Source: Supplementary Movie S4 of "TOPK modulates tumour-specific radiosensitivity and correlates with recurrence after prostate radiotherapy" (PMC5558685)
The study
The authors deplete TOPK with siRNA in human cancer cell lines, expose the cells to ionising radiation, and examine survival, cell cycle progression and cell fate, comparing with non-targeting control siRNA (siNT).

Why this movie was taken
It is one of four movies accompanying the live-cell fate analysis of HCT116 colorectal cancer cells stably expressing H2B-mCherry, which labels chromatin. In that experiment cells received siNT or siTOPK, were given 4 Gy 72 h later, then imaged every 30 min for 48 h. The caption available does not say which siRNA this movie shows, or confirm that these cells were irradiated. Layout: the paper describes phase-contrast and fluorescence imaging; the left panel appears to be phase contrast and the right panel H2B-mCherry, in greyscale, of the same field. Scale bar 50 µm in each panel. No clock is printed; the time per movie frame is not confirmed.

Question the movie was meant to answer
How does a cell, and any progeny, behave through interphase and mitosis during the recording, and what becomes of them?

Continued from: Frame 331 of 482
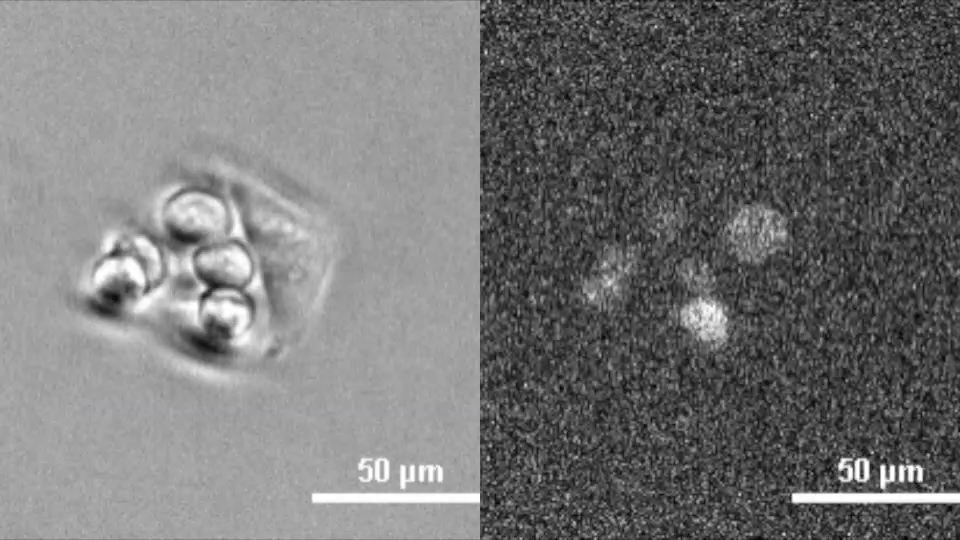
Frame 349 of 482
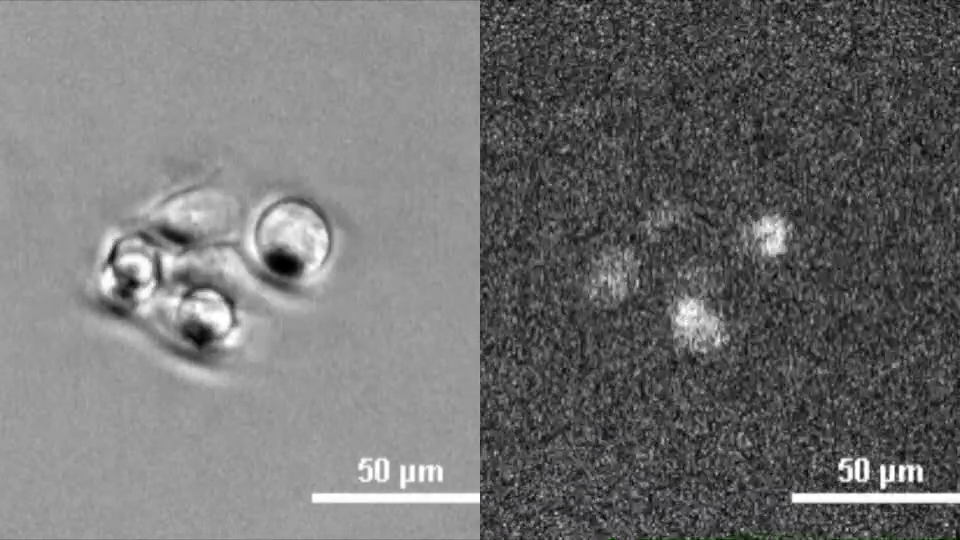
The flat cell finally appears to enter mitosis, so its long interphase was a delay or slower cycle rather than permanent arrest. It stays spread while its outer edge draws in and sharpens by frame 346, then by frame 349 it is a sphere about 22 µm across, detached from most of its neighbours. Its H2B-mCherry shrinks from a diffuse nucleus about 18 µm wide to a bright, irregular mass of roughly 14 µm, with the same summed signal. Cdk1-driven adhesion loss, cortical stiffening and chromosome condensation would explain this. Prometaphase is likely, but no plate is resolved and early apoptosis is not excluded. It rounds about 73 frames after its sister did, although both arose from the same mother.

The remaining older cell's daughters flatten and lose their steep rims, as adhesion returns in early interphase. The third division's daughters nest within almost one outline from about frame 336, probably stacked again, so binucleation stays open. The other newer cell's daughters remain overlapped, with a slightly longer chromatin patch.

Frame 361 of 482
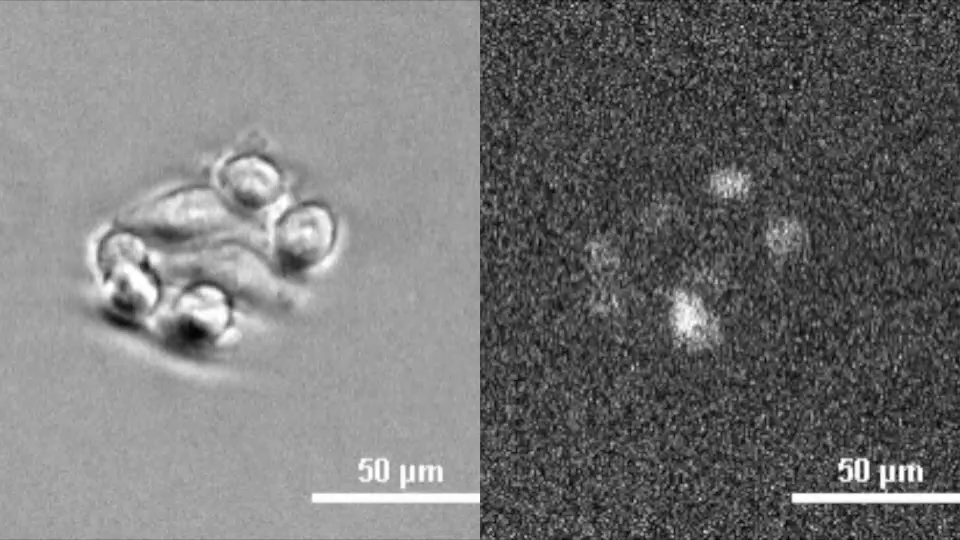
The flat cell completes a normal-looking division, bringing the colony to eight: all four second-generation cells have now divided. Its condensed chromatin was mitotic, not apoptotic. By frame 351 H2B-mCherry forms a narrow, edge-on metaphase plate; by frame 355 two compact masses lie about 17 µm apart, perpendicular to the former plate, in separate round daughters. This fits checkpoint satisfaction, cohesin cleavage and rapid furrowing, so the delay lay mainly before mitosis. No bridge or lagging chromatin is visible. One daughter's chromatin spreads and dims sooner, while the other keeps a brighter patch and grows a small, irregular fringe at its outer edge, probably post-mitotic blebs or early protrusions.

The third division's daughters emerge from stacking as two bodies, with faint nuclei about 14 µm apart by frame 361, making binucleation unlikely. The remaining older cell's daughters spread further and lengthen. The newer cell's daughters still share one bright chromatin patch, so their separation remains unconfirmed.

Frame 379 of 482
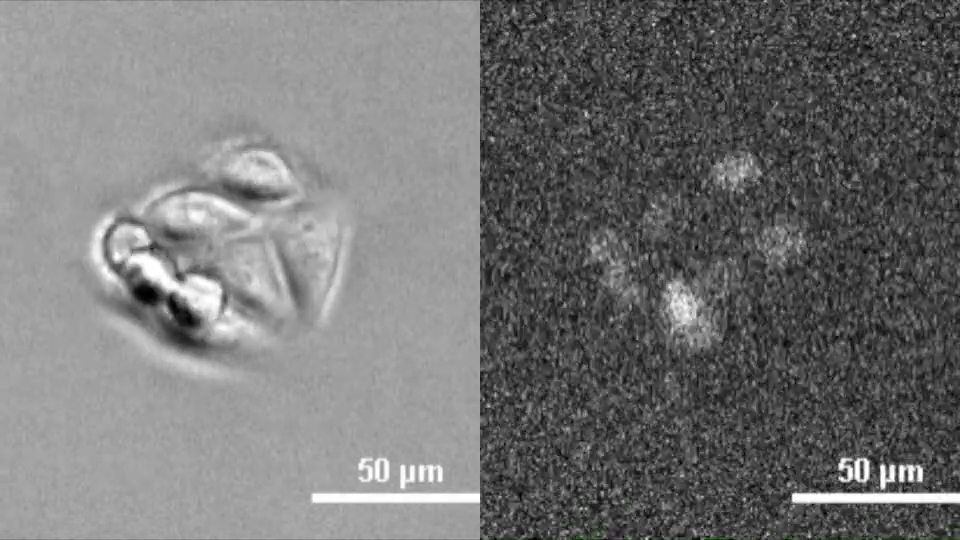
The newest daughters are re-entering interphase quickly and rebuilding epithelial contacts. One loosens from a rounded cell at frame 361 to a broad oval at frame 364, is angular and flat by frame 369, and is about 34 µm long by frame 379, meeting an older cell's daughter along a straight border. Integrin adhesion and lamellar protrusion probably drive this, with a cadherin junction likely forming under tension. Her sister flattens less, becoming oval; her irregular fringe gives way to a thin margin, favouring transient blebbing or protrusion over death. Both nuclei have diffuse H2B-mCherry.

The third division's daughters instead remain round about 105 frames after birth, overlapping and parting before reaching toward the newer cell's round daughter by frame 379. Perching on neighbours, weak adhesion or stress could explain this; their chromatin is not clearly condensed or fragmented.

The newer cell's daughters now show a bright chromatin patch with a dimmer extension, consistent with two offset nuclei, though binucleation remains possible. No new mitosis or death is visible.

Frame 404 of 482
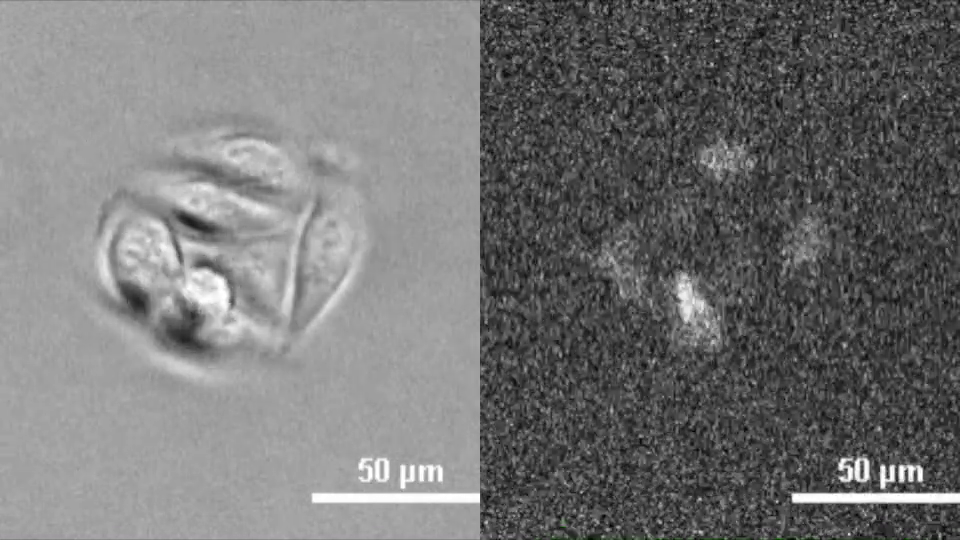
The third division's daughters may be merging after a long rounded phase of about 120 frames. They stay two refractile bodies with a cleft until frame 396, but at frame 399, the very next image, one smooth oval replaces them, with no internal border, and by frame 404 it has flattened to about 20 by 27 µm. Its faint, elongated H2B-mCherry signal still resolves into two masses about 10 µm apart, so no nucleus is lost. Late sister fusion through an uncut bridge would make a binucleate cell, so binucleation needs reopening. One sister spreading beneath the other remains possible, as these cells have stacked and parted before. Flattening argues against immediate death.

The newer cell's round daughter stays refractile; the chromatin there forms a bright streak with a dimmer extension by frame 404. Overlapping or squeezed nuclei fit, but condensation is not excluded.

Elsewhere, the flat daughter extends an outer lamella by frame 391, then narrows by frame 396 while keeping her straight, probably tensioned junction. Her sister flattens further.

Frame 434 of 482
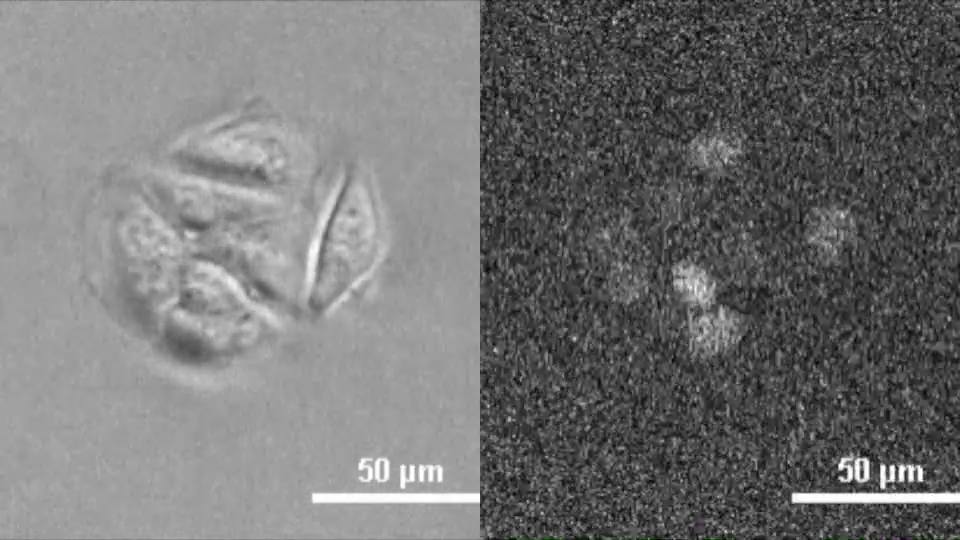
The colony is settling into a flatter epithelial islet, and its last rounded cells are spreading. The newer cell's round daughter loses her refractility mainly after frame 419. By frame 434 the bright H2B-mCherry streak has become two separate, diffuse nuclei about 15 µm apart, one beneath her outline and one in the lower body beside her. This favours two overlapping sisters that have slid apart, and argues against binucleation or apoptotic condensation. Growing integrin adhesion probably drives the spreading.

The third division's daughters flatten further behind a thin outer lamella, with two faint chromatin patches about 14 µm apart. No border between them is clear, so a binucleate cell or two closely joined sisters both fit.

The flat daughter pushes out and withdraws edges, then narrows sharply by frame 434. Her tensioned border swings outward around its retained lower attachment, suggesting weakened contact with neighbours, probably through contraction. No new mitosis or death is visible.

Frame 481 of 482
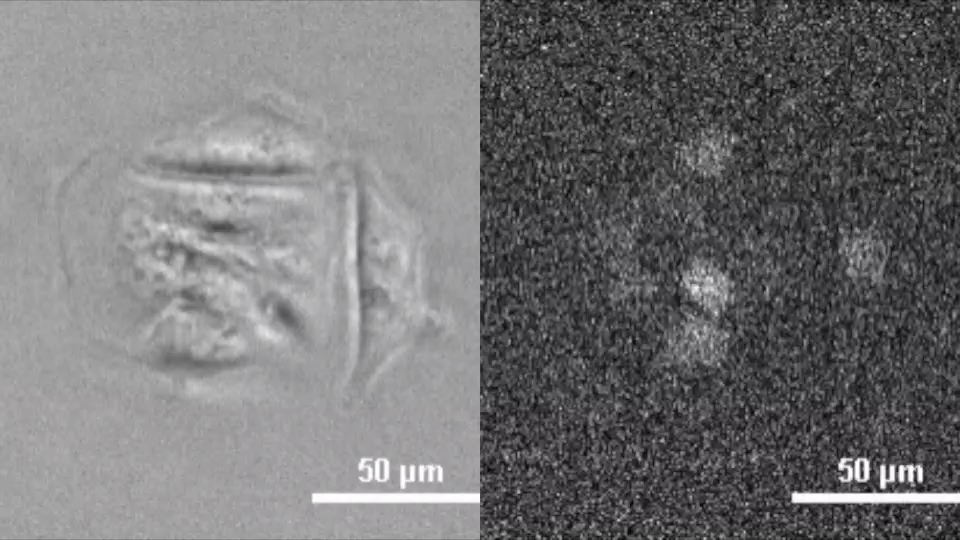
The colony ends as a broad, flat epithelial islet, with its outer cells still testing their attachments. The flat daughter spreads by frame 442, contracts as her lower tail lets go, and by frame 457 is a narrow spindle separated from her neighbours along most of her length. By frame 481 she fans outward again and closes much of that gap. Her nucleus narrows and rounds with her, fitting cycles of lamellar protrusion, actomyosin contraction and re-adhesion. Her inner border and the upper cell's straighten and lengthen, probably under actin-cable tension.

The third division's daughters extend their outer lamella, and the islet widens from about 90 to 115 µm. Their two faint nuclei stay separate, about 15 µm apart, with no clear border between them, so possible binucleation stays unresolved. The newer cell's daughters flatten last, by frame 481; their nuclei lie about 17 µm apart, the bright one now rounder, supporting two interphase sisters.

No new mitosis or death is visible, and all eight nuclei expected from six divisions are still present. The two starting cells thus each completed two rounds of division, giving eight cells, or seven if one pair fused. Without confirmed siRNA or irradiation, this cannot be assigned to TOPK.

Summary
HCT116 cells alternate between spread interphase, with diffuse H2B-mCherry chromatin, and rounded mitosis, when chromatin condenses and divides. Adhesion and cell-cell contacts then rebuild an epithelial islet. Two touching cells, probably sisters, separate their outlines by frames 11-21. They reach anaphase at frames 74 and 89. Their four daughters pivot, spread and form a two-by-two islet by frame 186, then become plumper again by frame 234 without dividing. Three daughters divide close together, at about frames 274, 284 and 286-289. The fourth stays flat in interphase until it rounds at frame 349 and divides by frame 354. Post-mitotic cells often overlap and separate, probably while weakly attached, and respread at very different rates. By frame 481 the colony is about 115 µm wide and flat. The file holds 193 distinct images. If they span 48 h, each step is 15 min, 10 frames equal 1 h, and second-generation cycles lasted roughly 19-27 h; at 30 min per image these times would double. The experiment's stated 30 min over 48 h does not fit this file, so timing stays unconfirmed.

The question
The movie answers the question partly. It shows clearly that both founders and all four daughters divide, with no visible death or permanent arrest (frames 74-89, 274-289 and 349-354). Companion Movies S1 and S2 show what death looks like in this system: a cell shrinks into dark remnants, and its chromatin fades or collapses into a crescent. Nothing like that lasts here. Anaphases look bipolar and no bridge or lagging chromatin is seen, although the noisy signal and coarse sampling could hide small defects. All eight nuclei expected from six divisions are still present at the end, but fusion of one pair's cell bodies is unresolved (frames 396-481). The final generation is still in interphase at frame 481, so its fate is unknown. One colony with unconfirmed siRNA and irradiation cannot show what TOPK does, nor whether these cells recovered from radiation damage.

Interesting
Sister cells lost synchrony: the flat cell divided about 70 frames after its sister. In untreated non-cancer RPE1 cells, sisters usually match in p21 and G1 length, but unequal inheritance can arrest just one (PMC5364389). Unequal damage, p21 or growth could act here. The delay is certain, its cause is not. Tracking many sister pairs with FUCCI, p21 and 53BP1 reporters would test it.

The third division's daughters stayed rounded for about 120 frames, then lost their visible border between two consecutive images (frames 396 and 399). Two nuclei persist within the shared outline, about 10 and later 15 µm apart. This could be late fusion through an uncut bridge, producing a binucleate cell, or sisters overlapping. TOPK is reported to support cytokinesis (PMC7916869), but one pair under an unknown siRNA cannot test that. Confidence in fusion is low to moderate, because borders between other flattened cells are also faint. Membrane and midbody markers with confocal stacks would distinguish them.

H2B-mCherry brightness followed lineage only partly. The newer pair's nuclei each gave about twice the older pair's summed signal at frame 186, and their mother was already somewhat brighter. Yet the two newer sisters, equal at birth, diverged: at the end the two daughters of one sum to nearly twice those of the other. Heritable and drifting expression are both possible; focus and bleaching also matter, so confidence is moderate. Integrated three-dimensional intensity, normalised to DNA and followed across lineages, would test this.

